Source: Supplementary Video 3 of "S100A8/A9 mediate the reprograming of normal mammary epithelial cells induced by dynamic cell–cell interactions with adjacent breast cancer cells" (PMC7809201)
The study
The authors mix non-tumorigenic human mammary epithelial cells (MCF10A) with human breast cancer cells (mainly MDA-MB-231), film them in culture and in living mice, and test whether the MCF10A cells change in behaviour, gene expression and signalling.

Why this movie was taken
It is part of the in vivo imaging. A 1:1 mixture of MCF10A cells carrying GFP (green) and MDA-MB-231 cells carrying RFP (red), 23,000 of each, was injected into the ear skin of a mouse (nude mouse in the results, C57BL/6 in the methods). The anaesthetised mouse was imaged by laser-scanning confocal microscopy about one hour after injection. The colours label cell type only. Single panel, one frame per minute for about 2 h; the printed clock (h:min:s) runs from 00:00:00 to 01:59:00. Images were compensated after acquisition. No scale bar is shown.

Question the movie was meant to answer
Soon after injection into living tissue, what do the two cell types do, and how do they behave relative to one another?

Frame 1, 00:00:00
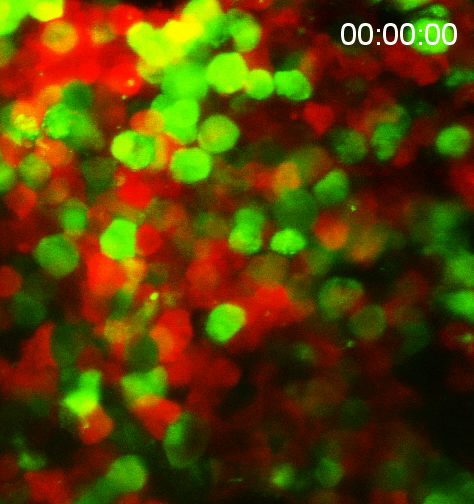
About an hour after injection into the ear skin, the two human cell types form a crowded, intermixed deposit in which most cells are still rounded, as expected of cells recently detached from culture and not yet spread on dermal matrix. MCF10A cells, marked by GFP, are non-tumorigenic epithelial cells that in culture join through E-cadherin junctions into cohesive sheets and depend on integrin adhesion and EGF signalling. MDA-MB-231 cells, marked by RFP, are mesenchymal-like cancer cells with little or no E-cadherin, and usually migrate singly on collagen. The movie asks which of them regains motility first in living tissue, and whether either changes its behaviour beside the other.

The mixture is not uniform. Several MCF10A cells sit against one another in a cluster, while others are isolated among MDA-MB-231 cells; this could be early cohesion, or simply clumps carried over from the suspension. Some MCF10A cells have flattened sides where they meet neighbours, suggesting packing pressure or adhesion. Many MDA-MB-231 cells look more angular and merge into continuous patches, so some may already be deforming. Where both labels coincide, cells probably overlap in depth, so this is not evidence of fusion or engulfment. Motility cannot be judged from one frame.

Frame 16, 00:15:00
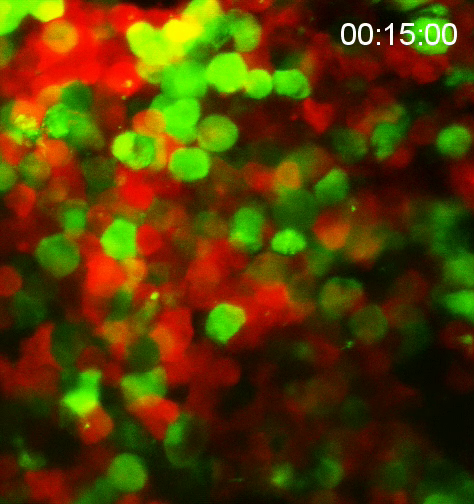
Neither population has started migrating. Over these 15 minutes almost every MCF10A and MDA-MB-231 cell keeps its place and neighbours, with displacements well below a cell diameter. In culture, both lines crawl about a third of a spread cell's width in this time (PMC12203836), so these cells are probably still rebuilding integrin adhesions and actin polarity, or are confined by packing. Slowed metabolism under anaesthesia or injection damage could also hold them still, though retained GFP and RFP suggest that most membranes are intact.

Local activity has begun, however. An angular MDA-MB-231 cell below the end of the MCF10A chain pushes one corner out as a blunt lobe toward that chain, while its body barely moves; this looks like an early actin-driven protrusion, though squeezing by neighbours could also shape it. A stacked MCF10A pair in the middle becomes less clearly two-lobed, through closer contact or a small focal change. In an MCF10A cell or pair beside the central cluster, a small GFP-poor spot darkens relative to its rim. The MCF10A cluster persists without clearly compacting or recruiting cells, so active cohesion is still unproven.

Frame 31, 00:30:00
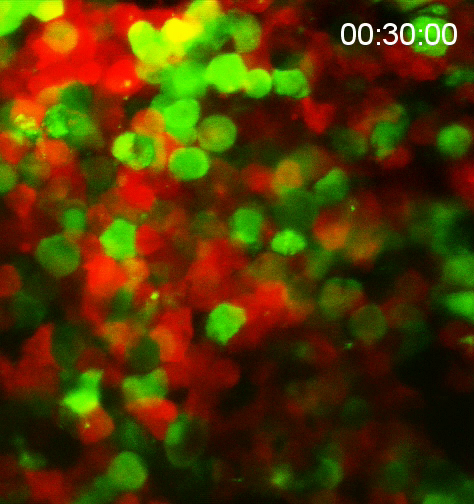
Most cells in both populations remain stationary, now about 90 minutes after injection, and none divides. A second quiet interval makes a brief pause less likely and favours cells that are still poorly anchored, tightly confined or recovering from detachment and injection.

A few MDA-MB-231 cells are more active. The angular cell below the chain's end keeps the lobe it pushed toward the MCF10A chain, so this is a sustained protrusion without body movement. Toward the right margin, a small MDA-MB-231 cell broadens along the edge of an elongated MCF10A neighbour, and its contact with a second MDA-MB-231 cell starts to thin. It may be spreading on that neighbour, or more of it may be entering the focal plane.

The MCF10A changes are subtle: the stacked pair becomes one compact body, and the GFP-poor spot beside the cluster deepens. The MCF10A cluster neither tightens nor gains members. An isolated MCF10A cell keeps its flat-sided outline against an MDA-MB-231 neighbour, so flattened faces do not require MCF10A–MCF10A adhesion; packing alone could create them.

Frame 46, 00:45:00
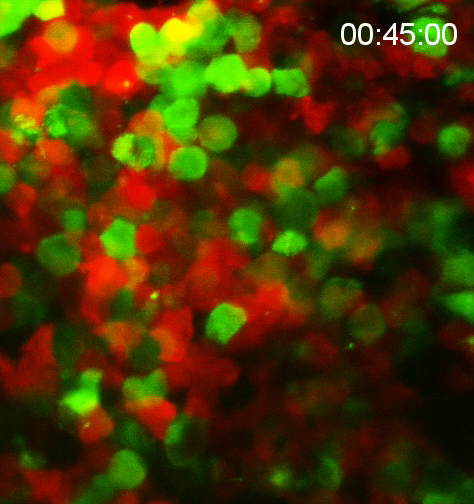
Both populations are still largely holding position, but cells of both types are slowly remodelling their outlines. The lowest MCF10A cell of the central cluster goes gradually from a broad oval to a shorter, squarer body, while its neighbours barely move. A bright cell in the chain above looks more polygonal, and the formerly stacked pair in mid-field stays compact. Because these changes are local and differ between cells, whole-tissue drift is an unlikely cause; actomyosin tension at the cortex, pressure from neighbours or a small rotation in depth could each produce them.

A new MDA-MB-231 protrusion appears: the cell just below the pentagonal MCF10A cell starts to push out a tapered lateral process from about 35 minutes, while its body edge stays put. The angular MDA-MB-231 cell below the chain's end holds its lobe. Toward the right margin, two MDA-MB-231 cells that had been touching begin to part as the lower one edges along its MCF10A neighbour. The MCF10A cluster gains no cells. Protrusion with little displacement suggests active cortices that still lack strong polarised traction, though passive deformation remains possible.

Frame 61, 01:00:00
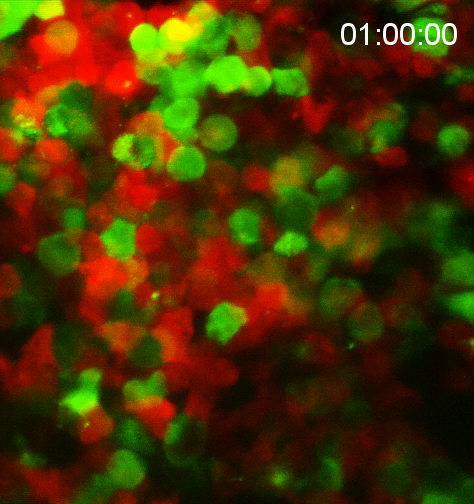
Most cells remain in place about two hours after injection, but some now extend processes and a few MDA-MB-231 cells start to shift. The MDA-MB-231 cell below the pentagonal MCF10A cell lengthens its lateral process to roughly a quarter of a cell diameter without moving its body. Another, just above the MCF10A cell or pair with the GFP-poor interior, changes from round to elongated and arches over its MCF10A neighbours, as a cell spreading on them might, although overlap in depth leaves direct contact uncertain. Toward the right margin, the two parting MDA-MB-231 cells are now clearly separate, a real loss of contact. Close by, an isolated rounded MCF10A cell shows a faint, slender process, so protrusion is not limited to the cancer cells.

The lowest MCF10A cell of the central cluster, which had become squarer, gradually rounds up again. This reversal fits fluctuating cortical tension, neighbour pressure or slight rotation better than steady spreading. The pentagonal MCF10A cell keeps its corners and looks slightly more indented between them. There is no sorting, and the MCF10A cluster does not grow.

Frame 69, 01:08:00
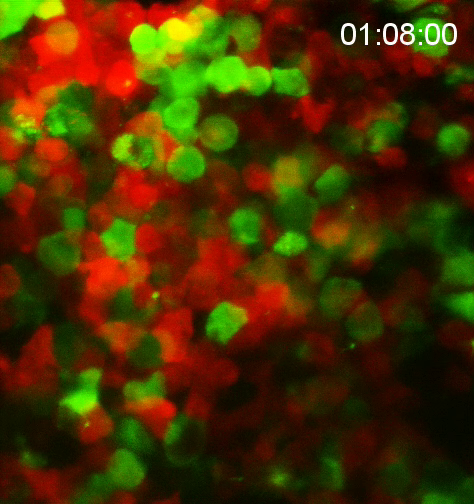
The deposit changes little over these eight minutes: neither MCF10A nor MDA-MB-231 cells divide or exchange neighbours, and positions hold. The lowest MCF10A cell of the central cluster, which had rounded up again, simply stays round, so its cortex has settled for now without going on to spread.

The processes already formed persist. The MDA-MB-231 cell below the pentagonal MCF10A cell keeps its lateral process at the same length, the angular one below the chain's end keeps its lobe, and the isolated MCF10A cell near the right margin keeps its slender process. Protrusions that neither retract nor pull the body along are probably anchored without generating enough traction.

The pentagonal MCF10A cell keeps its pointed corners with slightly concave sides. A free cell under cortical tension tends to bulge outward, so its corners are probably held at contacts, or neighbours press in between them; the movie cannot separate the two.

The GFP-poor interior of the MCF10A cell or pair beside the cluster deepens slightly again, perhaps a growing vacuole, a gap between two bodies or early damage.

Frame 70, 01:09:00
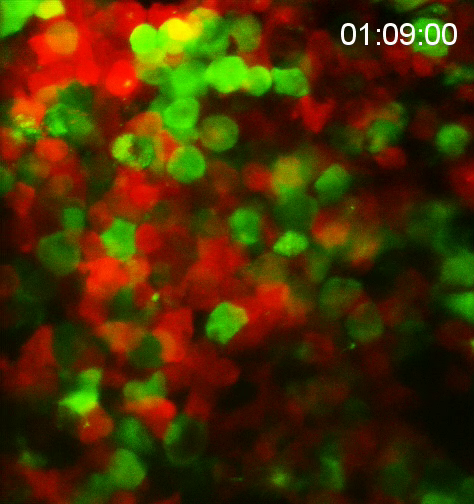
Neither population visibly changes in this minute: MCF10A and MDA-MB-231 cells keep their positions, contacts and outlines. The pentagonal MCF10A cell retains its corners, the lowest cell of the central cluster stays round, and the neighbouring MCF10A cell or pair keeps its GFP-poor interior.

One minute is too short to judge crawling, but it can test for faster cortical activity. In other systems, blebs swell and retract within about a minute or two, both in amoeboid migration and in apoptosis. No large bleb appears or disappears on the clearly outlined cells, so vigorous blebbing is unlikely here, though small or out-of-focus blebs could be missed. This fits the slow outline changes seen earlier, which probably reflect gradual shifts in cortical tension or neighbour pressure. Cells at the left margin dim in both labels together, which suggests an imaging change rather than GFP or RFP leaking from damaged cells.

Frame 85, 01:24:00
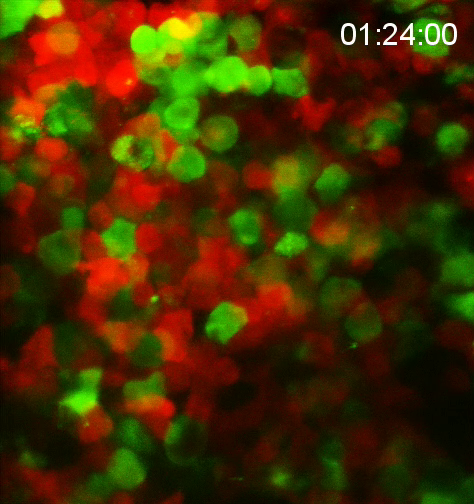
Most cells stay put about 2 hours 25 minutes after injection, deforming slowly. The lowest MCF10A cell of the central cluster gradually loses some of its roundness and becomes more angular, while its centre and neighbours stay in place. It has squared, rounded and begun to flatten again, which fits fluctuating cortical tension or neighbour pressure better than steady spreading, though a small rotation or focal shift could contribute.

The pentagonal MCF10A cell keeps its corners, so whatever holds it at its contacts is stable over many minutes. In the MCF10A cell or pair beside the cluster, the GFP-poor interior keeps deepening relative to its rim while the outline holds. This argues against sudden lysis, but fits a growing vacuole, a widening gap or a slow focal shift.

Some MDA-MB-231 cells remain more active. The lateral process below the pentagonal MCF10A cell persists. The two MDA-MB-231 cells that parted toward the right margin move further apart, the lower one creeping along its MCF10A neighbour while the upper one shifts away and shrinks in the plane. These are slow, isolated shifts; neither type sorts or migrates as a population.

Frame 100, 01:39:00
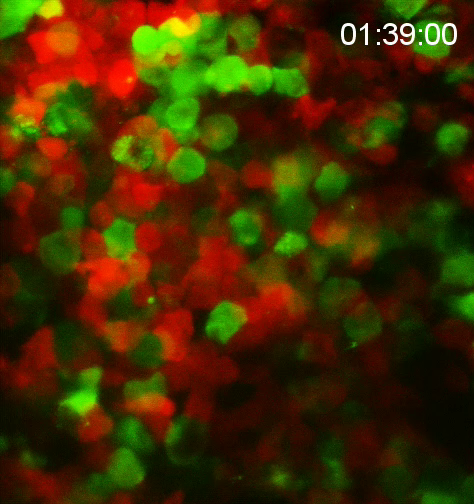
Most cells stay in place about 2 hours 40 minutes after injection, still deforming slowly against their neighbours. The lowest MCF10A cell of the central cluster becomes more polygonal while its position and contacts hold. Its outline has already reversed once, so this could be another fluctuation in cortical tension or neighbour pressure rather than the start of spreading.

MDA-MB-231 cells show the clearest remodelling. The angular cell below the chain's end, once heart-shaped, thins and extends a second arm to the side while its lower tip draws in, so it spreads laterally with only a small shift of its centre. The MDA-MB-231 cell that parted from its partner toward the right margin keeps creeping along the elongated MCF10A cell. The oval cell below the textured MCF10A cells at the left becomes slightly more tapered at one end. Active protrusion could explain these changes, although squeezing or depth shifts may contribute.

The pentagonal MCF10A cell keeps its corners, the slender MCF10A process near the right margin persists, and the GFP-poor interior deepens further. No sorting or recruitment appears between the two types.

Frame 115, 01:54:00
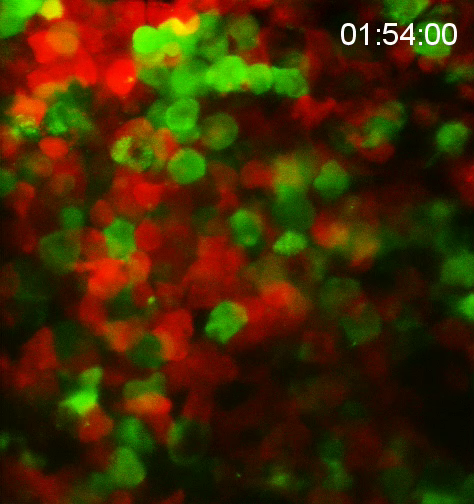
Most cells remain in place close to three hours after injection, while a few MDA-MB-231 and MCF10A cells keep extending. The lowest MCF10A cell of the central cluster does not continue flattening; its corners soften a little and its position holds. This further weakens spreading as the explanation and favours fluctuating cortical tension or neighbour pressure, with slight rotation or focal change still possible.

Near the right margin, the slender process beside the isolated MCF10A cell, first visible about an hour ago, is now longer than half the cell's diameter. Its gradual outward growth in line with the cell favours a slender protrusion over a fixed matrix fibre, though a tether or slow focal change remains possible; the body does not follow it. A separate MCF10A cell to the right of the cluster becomes a little more angular without advancing.

The MDA-MB-231 cell below the chain's end stretches its side arm further, and the one below the pentagonal MCF10A cell keeps its lateral process. The pentagonal cell and the GFP-poor interior persist. Neither type sorts.

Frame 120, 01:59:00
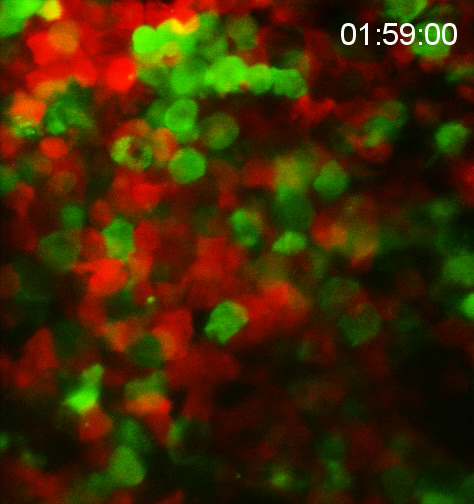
Both populations end the recording largely in place, about three hours after injection: no MCF10A or MDA-MB-231 cell clearly migrates, divides or changes neighbours in these last five minutes, and outline changes are small. The pentagonal MCF10A cell keeps its corners, and an MCF10A cell beside a large MDA-MB-231 patch keeps its notched edge, so these contact-shaped outlines are stable. The MDA-MB-231 cell just below the pentagonal cell holds its tapered process, which does not pull the body along; it may be anchored, or shaped by packing. The isolated MCF10A cell near the right margin also keeps its slender process.

Over the whole recording, typical cells of either type have moved only about a tenth of a cell diameter. A few MDA-MB-231 cells are exceptions, shifting by a third to a half of a diameter or extending arms, and at least one MCF10A cell has grown a process. Weak matrix adhesion, confinement or slow recovery probably limits the rest. The two types remain intermixed, without sorting. Two hours in one plane cannot exclude later migration, and without each type injected alone, any mutual influence remains untested.

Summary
After losing substrate attachment, cells must rebuild integrin adhesions and polarised actin before they can crawl, while cortical actomyosin and neighbour contacts set their shape. Here, MCF10A and MDA-MB-231 cells began as a crowded, mostly rounded mixture (00:00). Over two hours most kept their places and neighbours, with typical net displacements near a tenth of a cell diameter and no recognisable division.

Against this quiet background a few cells became active. A heart-shaped MDA-MB-231 cell pushed a lobe toward the MCF10A chain by 00:15 and extended a side arm by 01:39. Another, below the pentagonal MCF10A cell, grew a lateral process from about 00:35 and kept it. A third arched over MCF10A neighbours by 01:00, and two touching MDA-MB-231 cells near the right margin separated between 00:30 and 01:00. An isolated MCF10A cell put out a slender process from about 00:50 that lengthened to the end. The lowest central-cluster MCF10A cell only fluctuated: squarer at 00:45, round at 01:08, angular again by 01:39. Early adhesion, cortical tension and packing probably all contribute. Slow focal change and bleaching limit the reading of faint cells.

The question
Soon after injection, both cell types mainly stay put and deform or protrude locally. Comparing 00:00, 00:45, 01:08, 01:39 and 01:59 shows the same mixed arrangement, without sorting or pursuit. The largest shifts, a third to a half of a cell diameter, belong to MDA-MB-231 cells, but typical displacements of the two types do not differ clearly. Some MDA-MB-231 cells creep along or over MCF10A cells; apparent contact does not demonstrate signalling or adhesion.

The movie answers the question partly: it describes early positions and shapes well, but not mutual influence. That would require each type injected alone, depth-resolved imaging and longer recording. The limited migration could reflect slow recovery, confinement, anaesthesia or damage, and may not last.

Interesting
First, an MCF10A cell or pair beside the cluster has only a faint GFP-poor spot at 00:00. It darkens steadily from about three quarters to one third of the rim's brightness, becoming ring-like by 01:59. It could be a growing vacuole, injury, a gap between two bodies or a focal change. Uniform bleaching would not change this ratio. The change is clear, its cause uncertain; z-stacks with membrane, lysosomal and viability dyes would help.

Second, the isolated MCF10A cell near the right margin extends a thin process to more than half its diameter while its body hardly moves. A non-tumorigenic cell protruding this early is notable, and no cancer cell is needed at the tip to explain it. I am fairly confident that it lengthens, less so that it is actin-driven; a tether or focal change remains possible. Actin and collagen imaging would test this.

Third, MDA-MB-231 cells extend arms and, in a few cases, shift before any real migration. Anchorage may precede traction. I am confident of the shapes, less of the mechanism; collagen imaging, integrin blockade and laser cutting of a process could separate anchorage from packing.

